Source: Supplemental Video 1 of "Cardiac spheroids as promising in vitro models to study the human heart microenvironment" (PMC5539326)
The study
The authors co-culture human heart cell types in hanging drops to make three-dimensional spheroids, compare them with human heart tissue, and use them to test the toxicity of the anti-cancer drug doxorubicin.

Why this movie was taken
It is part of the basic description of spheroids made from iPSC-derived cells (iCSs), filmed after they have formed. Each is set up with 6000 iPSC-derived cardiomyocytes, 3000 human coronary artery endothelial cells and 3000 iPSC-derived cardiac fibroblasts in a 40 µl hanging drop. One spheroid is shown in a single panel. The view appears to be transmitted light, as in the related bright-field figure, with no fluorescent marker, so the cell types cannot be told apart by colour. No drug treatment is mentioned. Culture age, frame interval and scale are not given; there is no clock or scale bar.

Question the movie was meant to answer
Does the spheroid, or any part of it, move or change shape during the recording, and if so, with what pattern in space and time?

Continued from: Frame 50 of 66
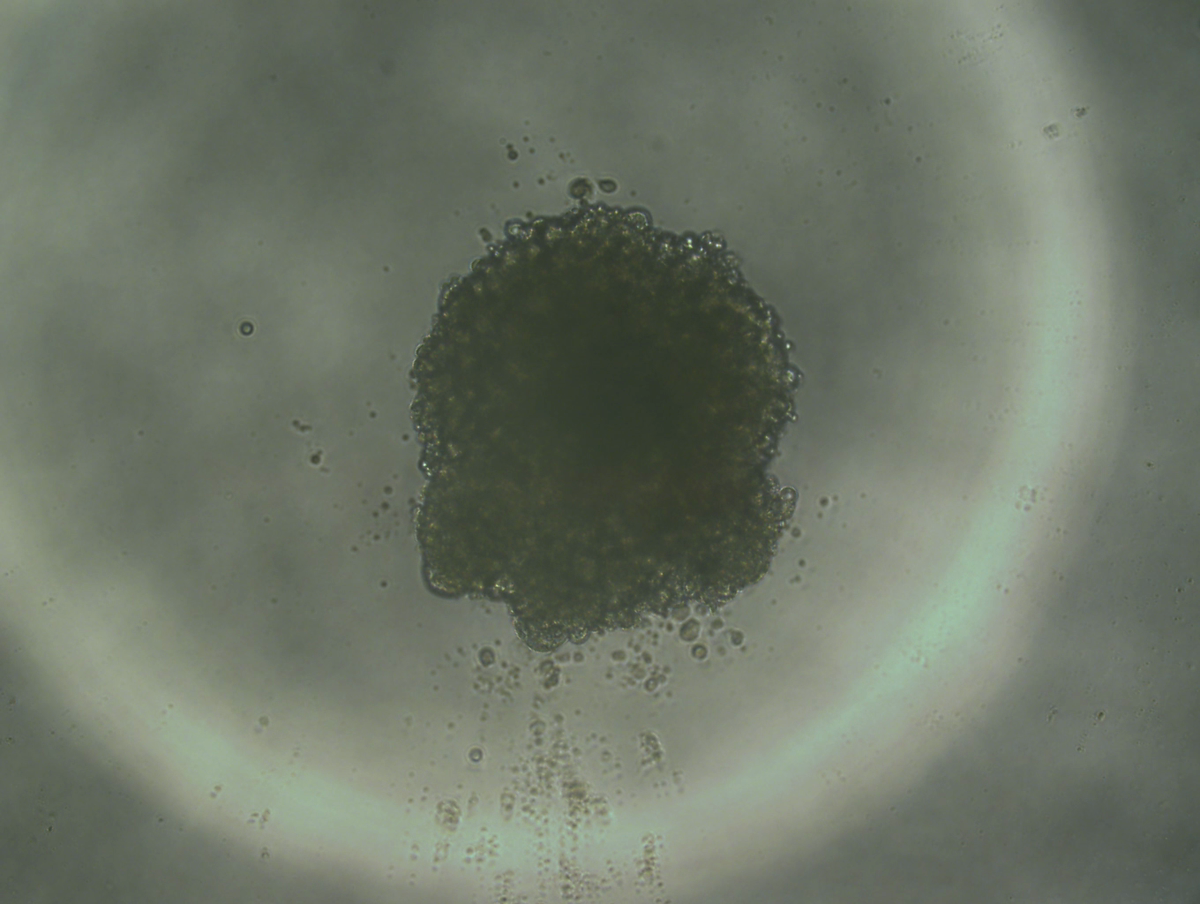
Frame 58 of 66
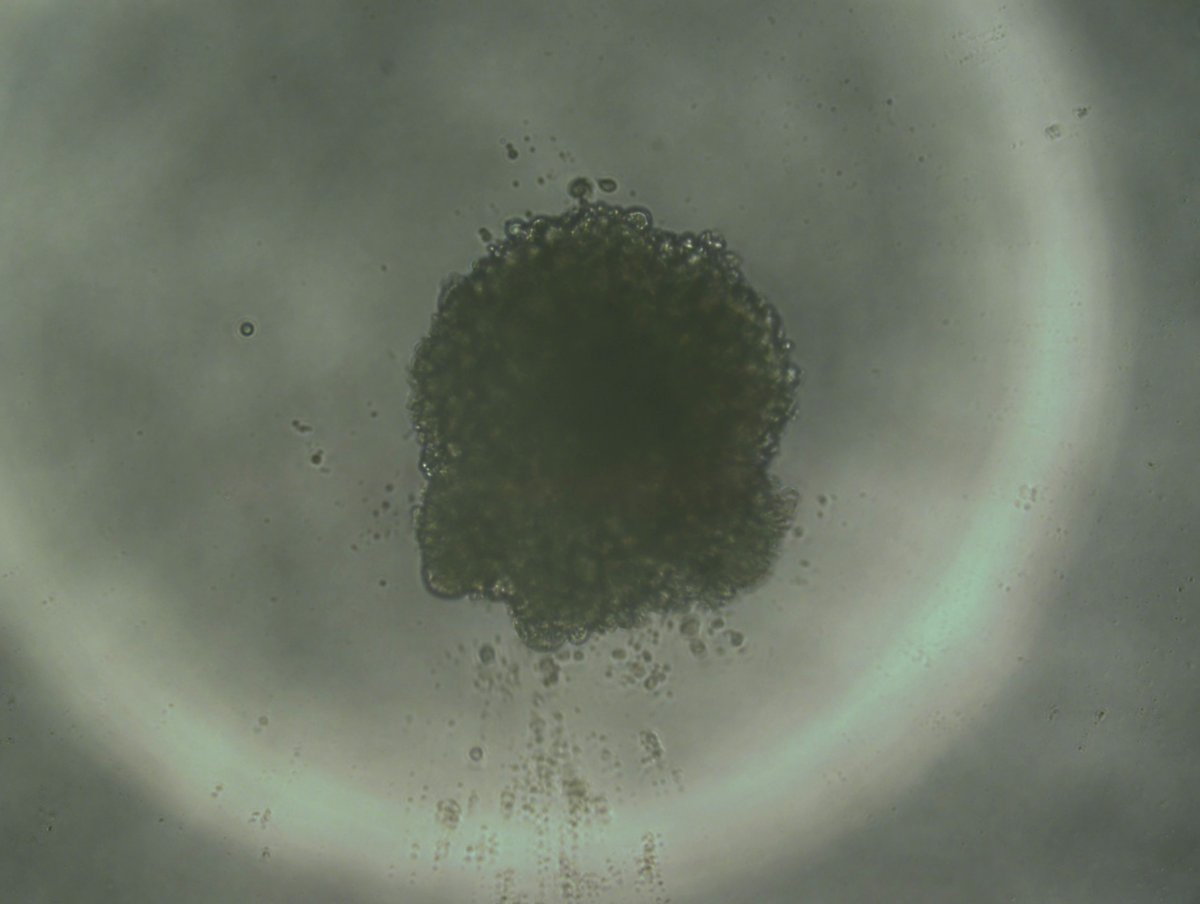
The cardiomyocytes have started a third twitch, so the spheroid now shows a rhythm rather than isolated events. The tissue stays still through frame 57. In frame 58 the lobe beyond the notch shifts outward and its rim cells smear. Successive onsets are now 26 and 27 frames apart, equal within the one-frame sampling. The second twitch was also caught slightly earlier in its outward movement than the first and third, so the true intervals are probably closer still. Such regular spacing without visible early beats fits one dominant spontaneous pacemaker, probably with each cycle of membrane and calcium recovery bringing it back to threshold. Three beats cannot establish long-term stability.

The opposite flank blurs and moves out in the same exposure, as it did at both earlier onsets, while the domed end and isolated free cell stay nearly fixed. Both sides have therefore set off together three times, and the lobe simply moves furthest. Rapid gap-junction spread would explain this, though passive pushing remains possible. Loose cells repeat their outward-phase paths: those along the lobe go outward, while larger ones beneath approach the tissue.

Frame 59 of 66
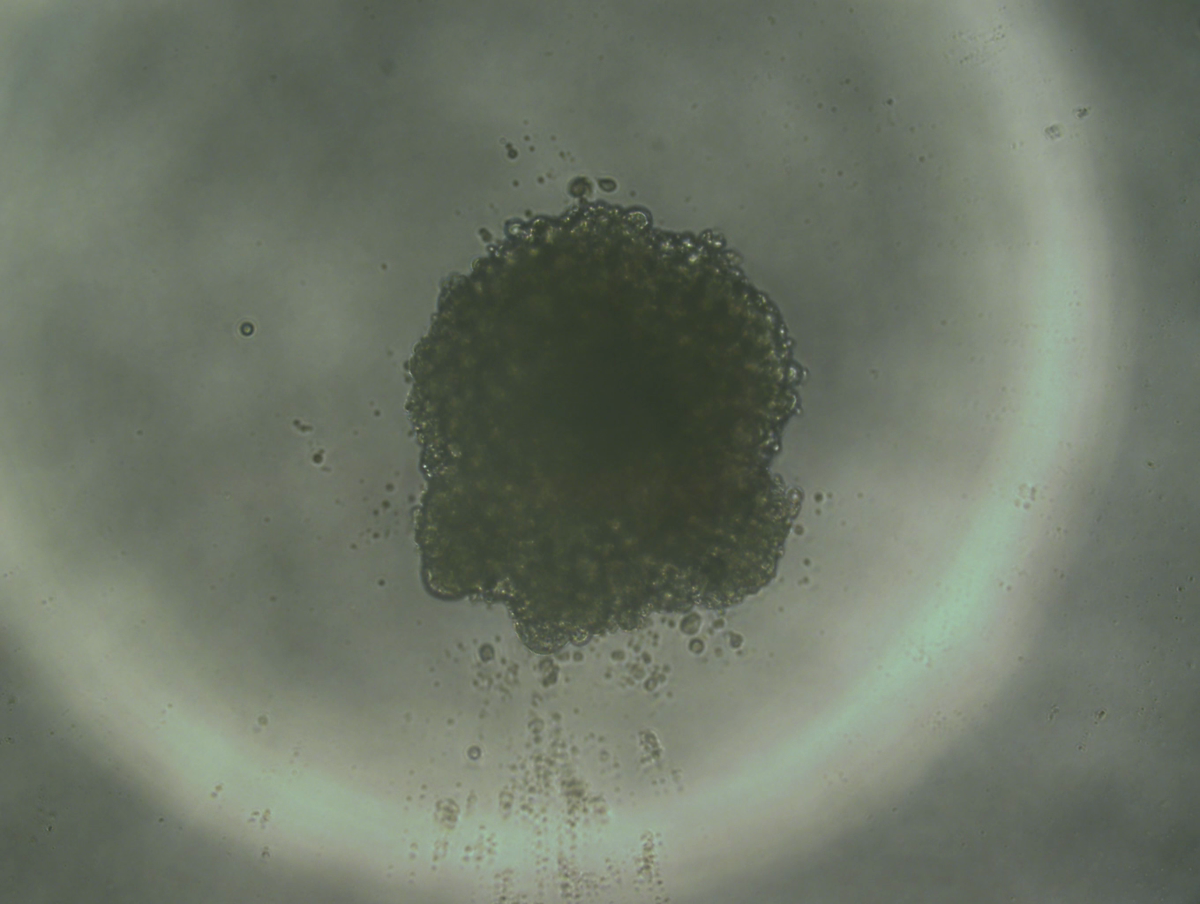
The third twitch has reached about its fullest visible extent, one frame after onset, as in both earlier beats. From frame 58 to frame 59 the lobe makes most of its outward movement, both flanks of the main body move out by less, and the domed end and far tip edge outward least. Rim cells smeared in frame 58 are sharp again on the lobe and the opposite flank, so both sides have slowed together. That favours near-synchronous activation, although passive pushing from a contracting core would look similar.

The spheroid has now spread the same way three times. The lobe's prominent rim cell beside the notch is displaced equally in all three beats, so there is no strong-weak alternation. Long, even pauses probably let the cardiomyocytes refill their sarcoplasmic reticulum to a similar level, so each excitation releases a similar amount of calcium; this is inferred from movement alone. The loose cells repeat their mixed paths: those along the lobe move outward, one near the notch moves inward, and a large one beneath edges toward the tissue.

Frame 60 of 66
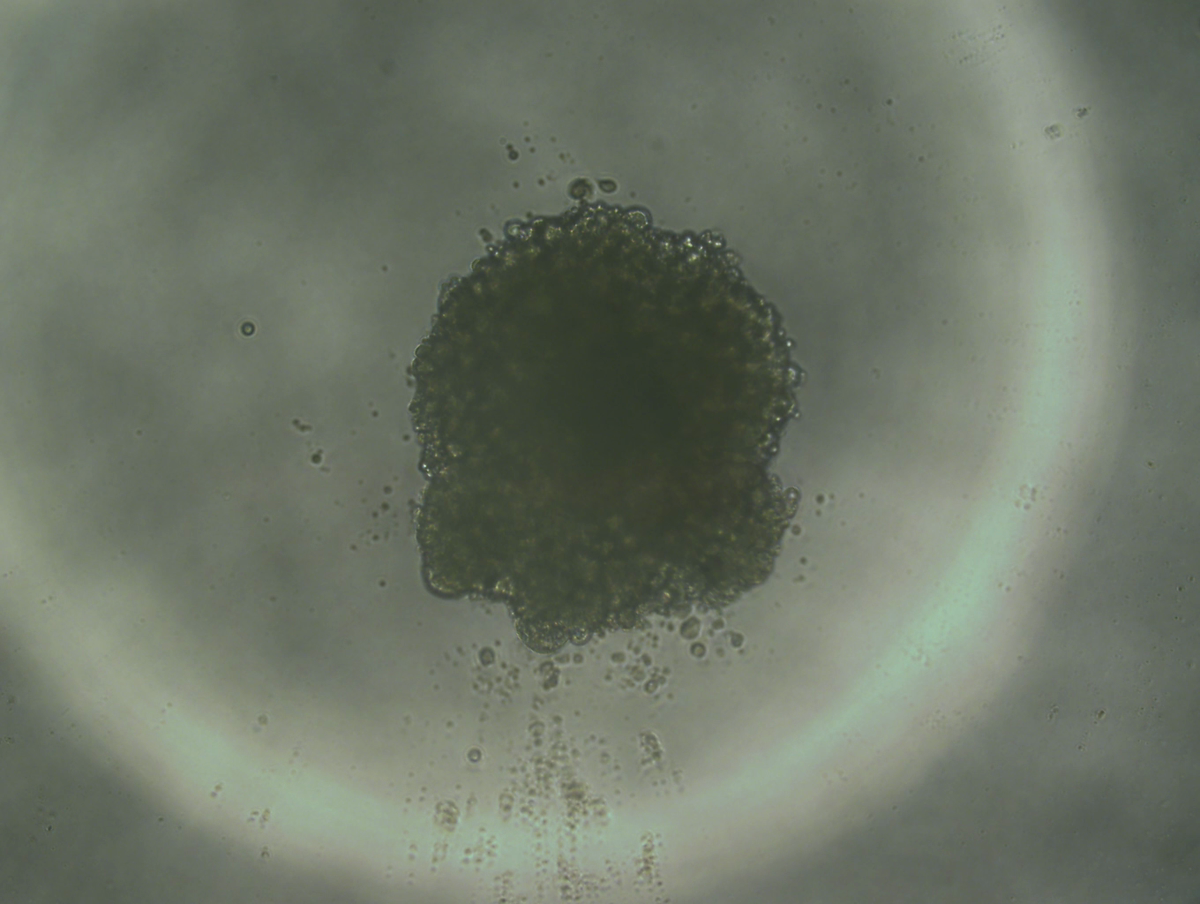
The third twitch has turned into its fast return, most likely as the cardiomyocytes relax. From frame 59 to frame 60 the opposite flank draws back about three-quarters of the way, the lobe's outer and lower edges about half-way, and the domed end and far tip only slightly. Onset, fullest displacement and return have now fallen in successive frames three times. Each excitation therefore probably ends in much the same way: the membrane repolarises, calcium entry stops, and calcium is pumped back into the sarcoplasmic reticulum, which also restocks it for the next beat.

The lobe's lower rim cells are streaked and still travelling fast, whereas those on the opposite flank are already sharp after moving in. The opposite flank has thus led the return in every beat, with the lobe behind it and the two ends last. Its myocytes may relax earlier, or the regions may recoil at different rates through different stiffness. Loose cells against the lobe follow it inward, while the one near the notch and some larger ones beneath move away, retracing their outward-phase paths as displaced fluid would.

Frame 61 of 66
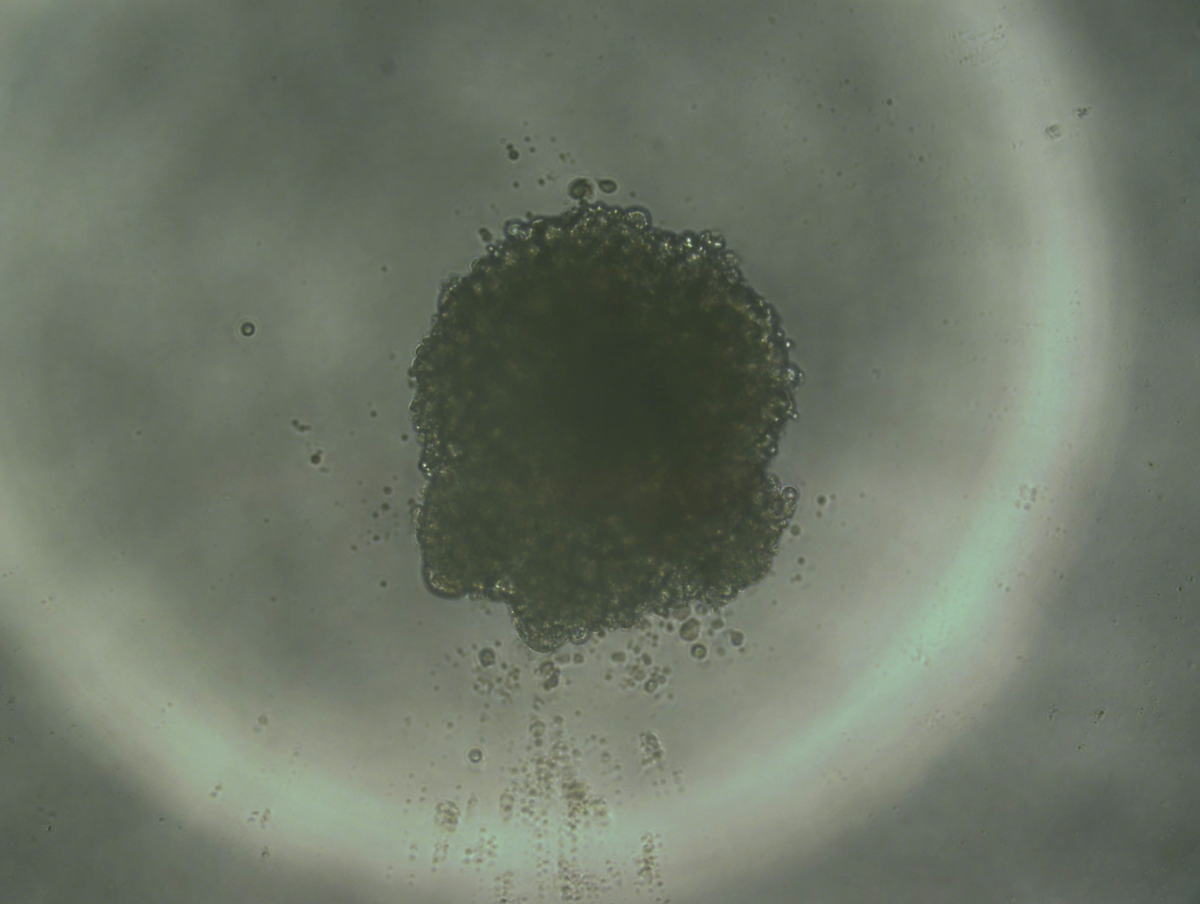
The spheroid is finishing the fast return of its third twitch. From frame 60 to frame 61 the lobe's outer edge draws in and its lower edge pulls back further, uncovering more of the loose cells beneath. Its streaked rim cells are sharp again, so they have slowed. The flank above the notch and the far tip draw in clearly as well, the domed end more gently, while the opposite flank, already mostly back, hardly moves.

This order has now come in all three beats, so it belongs to the tissue rather than to one irregular beat. The lobe is not the last to recover: it is nearly back by now, whereas the flank above the notch keeps about a third of its displacement and the domed end somewhat more. One guess is that the tissue differs in stiffness or compaction from place to place. Slower calcium removal by some of its myocytes would look the same, and a calcium or voltage reporter combined with stiffness measurements could separate the two.

Small loose cells along the lobe still move inward, while the one near the notch and a larger one beneath edge away, so the recoil is still driving some flow.

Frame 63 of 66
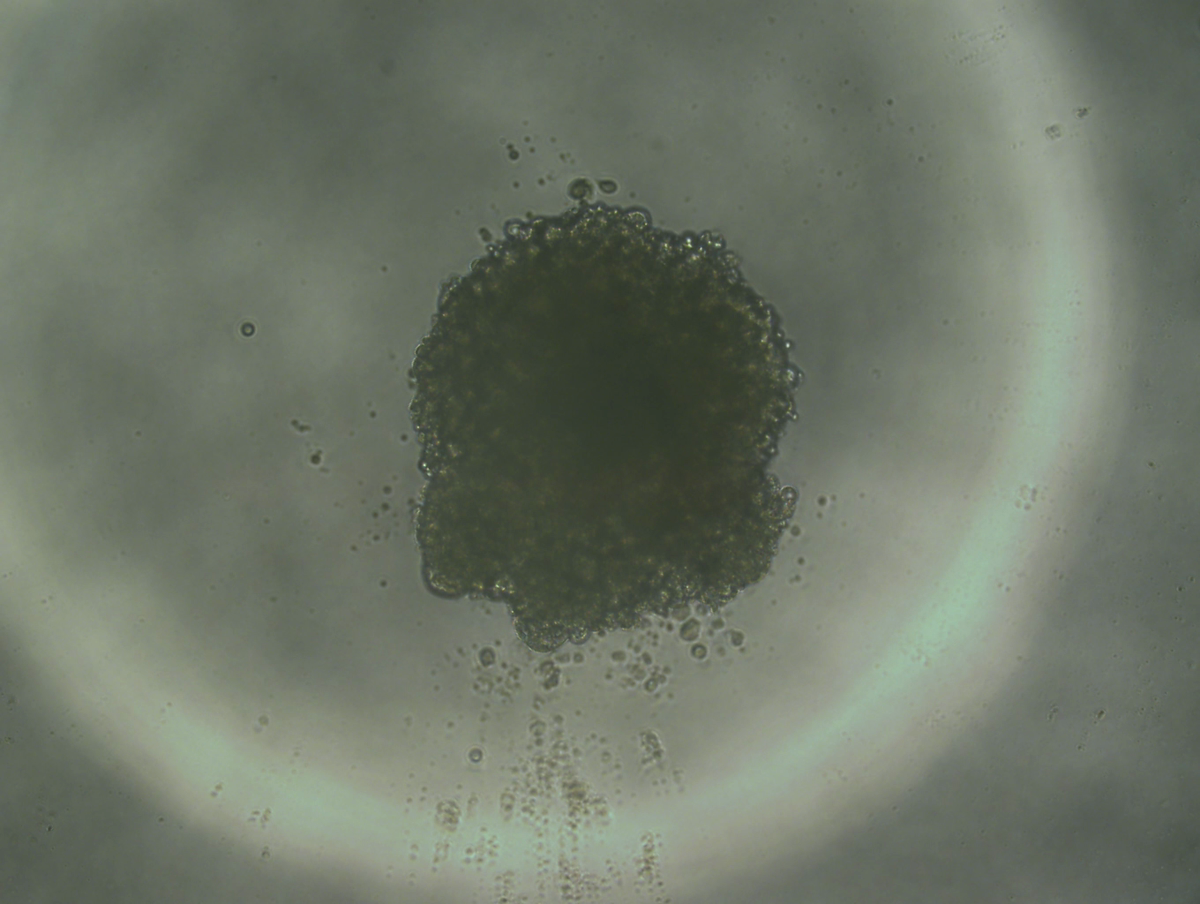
The third twitch has passed into its slow tail, and the tissue is settling toward diastole. From frame 61 to frame 63 the lobe's rim cells beside the notch creep slightly further inward and stay sharp. The flank above the notch, the domed end and the far tip creep in by similar small amounts, and the opposite flank almost holds still. The small loose cell near the notch edges outward a little and the larger ones beneath hardly move, so little flow remains.

This tail has now followed all three beats at the same delay, beginning three to five frames after onset, without a rebound. Either the cardiomyocytes are clearing the last calcium, or viscous cells and fibroblast matrix are slowing the recoil; the outline cannot tell which. If sodium-calcium exchange removes some of that calcium, its inward current could also help the pacemaker cells depolarise toward the next beat. At the observed spacing, that beat would fall near frame 84, after the movie ends.

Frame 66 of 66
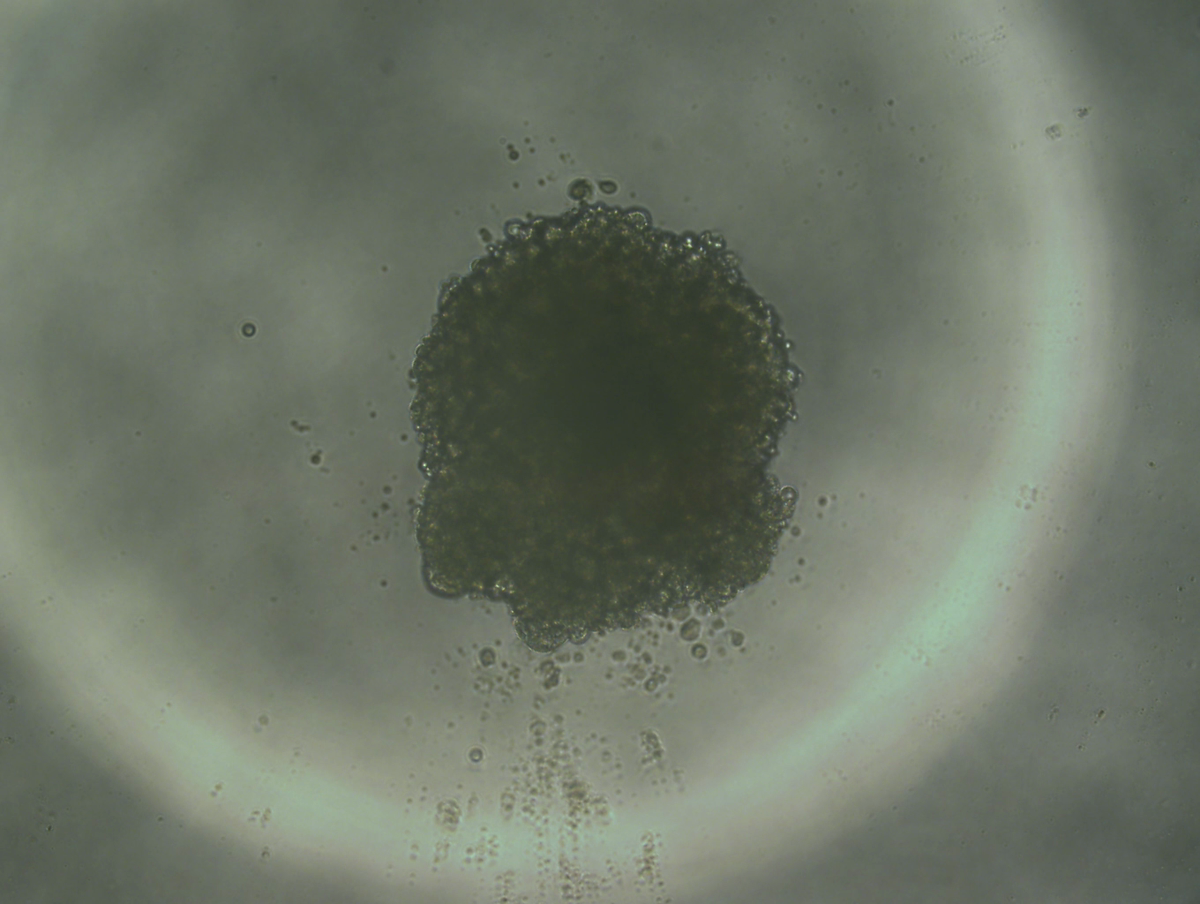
The spheroid has nearly come to rest after its third twitch, so its cardiomyocytes have probably re-entered diastole. From frame 63 to frame 66 the lobe, notch, opposite flank and domed end hold their outlines and the rim cells stay sharp. The slow inward tail has almost ended, again without a rebound or an aftercontraction; the flank above the notch still lies about a tenth of its twitch displacement outside its resting place, as it did at this stage of the earlier beats. The larger loose cells beneath the lobe also stay put, so the flow driven by recoil has died away.

Over the whole movie, the tissue therefore moves in three brief, similar twitches separated by long quiet pauses. In each the whole outline spreads, most at the lobe and least at the two ends. This fits one slow pacemaker exciting coupled cardiomyocytes. The outline cannot show where that pacemaker lies, whether the lobe contracts itself or is pushed, or how the endothelial cells and fibroblasts contribute; calcium or voltage imaging could address the first two. Two intervals also say little about long-term regularity.

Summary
This heart-like tissue beats on its own. Human cardiomyocytes, endothelial cells and fibroblasts form a cohesive, lobed aggregate, and the cardiomyocytes very probably drive its twitches, each excitation releasing calcium and shortening sarcomeres. Twitches begin at frames 5, 31 and 58, 26 and 27 frames apart. Each reaches about its fullest extent one frame later (6, 32, 59), returns fast over the next two frames (7–8, 33–34, 60–61), then creeps back in a slow tail that takes about ten more frames to fade. The whole outline spreads: the lobe beyond the notch moves furthest, both flanks less, and the domed end and far tip least. Between twitches the tissue stays still, apart from that fading tail, probably in diastole while calcium stores refill and a pacemaker nears threshold. By frame 66 the tissue is close to its earlier resting outline, so the shape change is reversible. One dominant pacemaker exciting coupled cells fits this best, but movement alone cannot show electrical coupling.

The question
Yes, the spheroid moves, changing shape briefly and reversibly three times. The movie answers clearly that it moves, and partly with what pattern. In time, the onsets (5, 31, 58) show near-even spacing and the twitches are nearly equal in size, but two intervals cannot establish long-term regularity, and without a frame interval there is no beating rate. In space, the lobe and both flanks set off within the same frame in all three beats, so no region visibly leads; the lobe only moves furthest. I saw no region beating to its own rhythm. Whether the whole tissue contracts, or one region pushes the rest, stays open, because the core is opaque and movement along the line of view is hidden.

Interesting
1. The return is staggered in the same order in all three beats. One frame after the peak (7, 33, 60) the flank opposite the lobe keeps about a quarter of its displacement, the lobe about half, and the domed end and far tip about four-fifths. The flank above the notch has the longest tail. Regions may differ in stiffness, or their cardiomyocytes may relax at different times. I am confident of the order, not its cause. Fast calcium or voltage imaging with local stiffness measurements would separate these.

2. The spheroid widens by about 2% during each twitch and lengthens by about 1%, so no visible axis shortens. Cardiomyocytes probably shorten it along the line of view. Tilting alone is unlikely, because opposite sides all move outward, and many loose cells move toward the tissue at the same moment. I am confident of the spreading and less sure of the mechanism. Side-view or light-sheet imaging, then sarcomere staining, would test it.

3. An isolated free cell ends slightly nearer the spheroid, creeping mostly while the tissue rests. Specks beyond the far side of the spheroid creep away from it at a similar pace, so a slow flow through the drop explains this better than settling toward its lowest point. Some loose cells beside the lobe behave differently: they retrace most of each beat's path but end up slightly displaced, suggesting a small net push per beat. My confidence is moderate. Tracking beads with and without blebbistatin, which stops contraction, would separate the two.

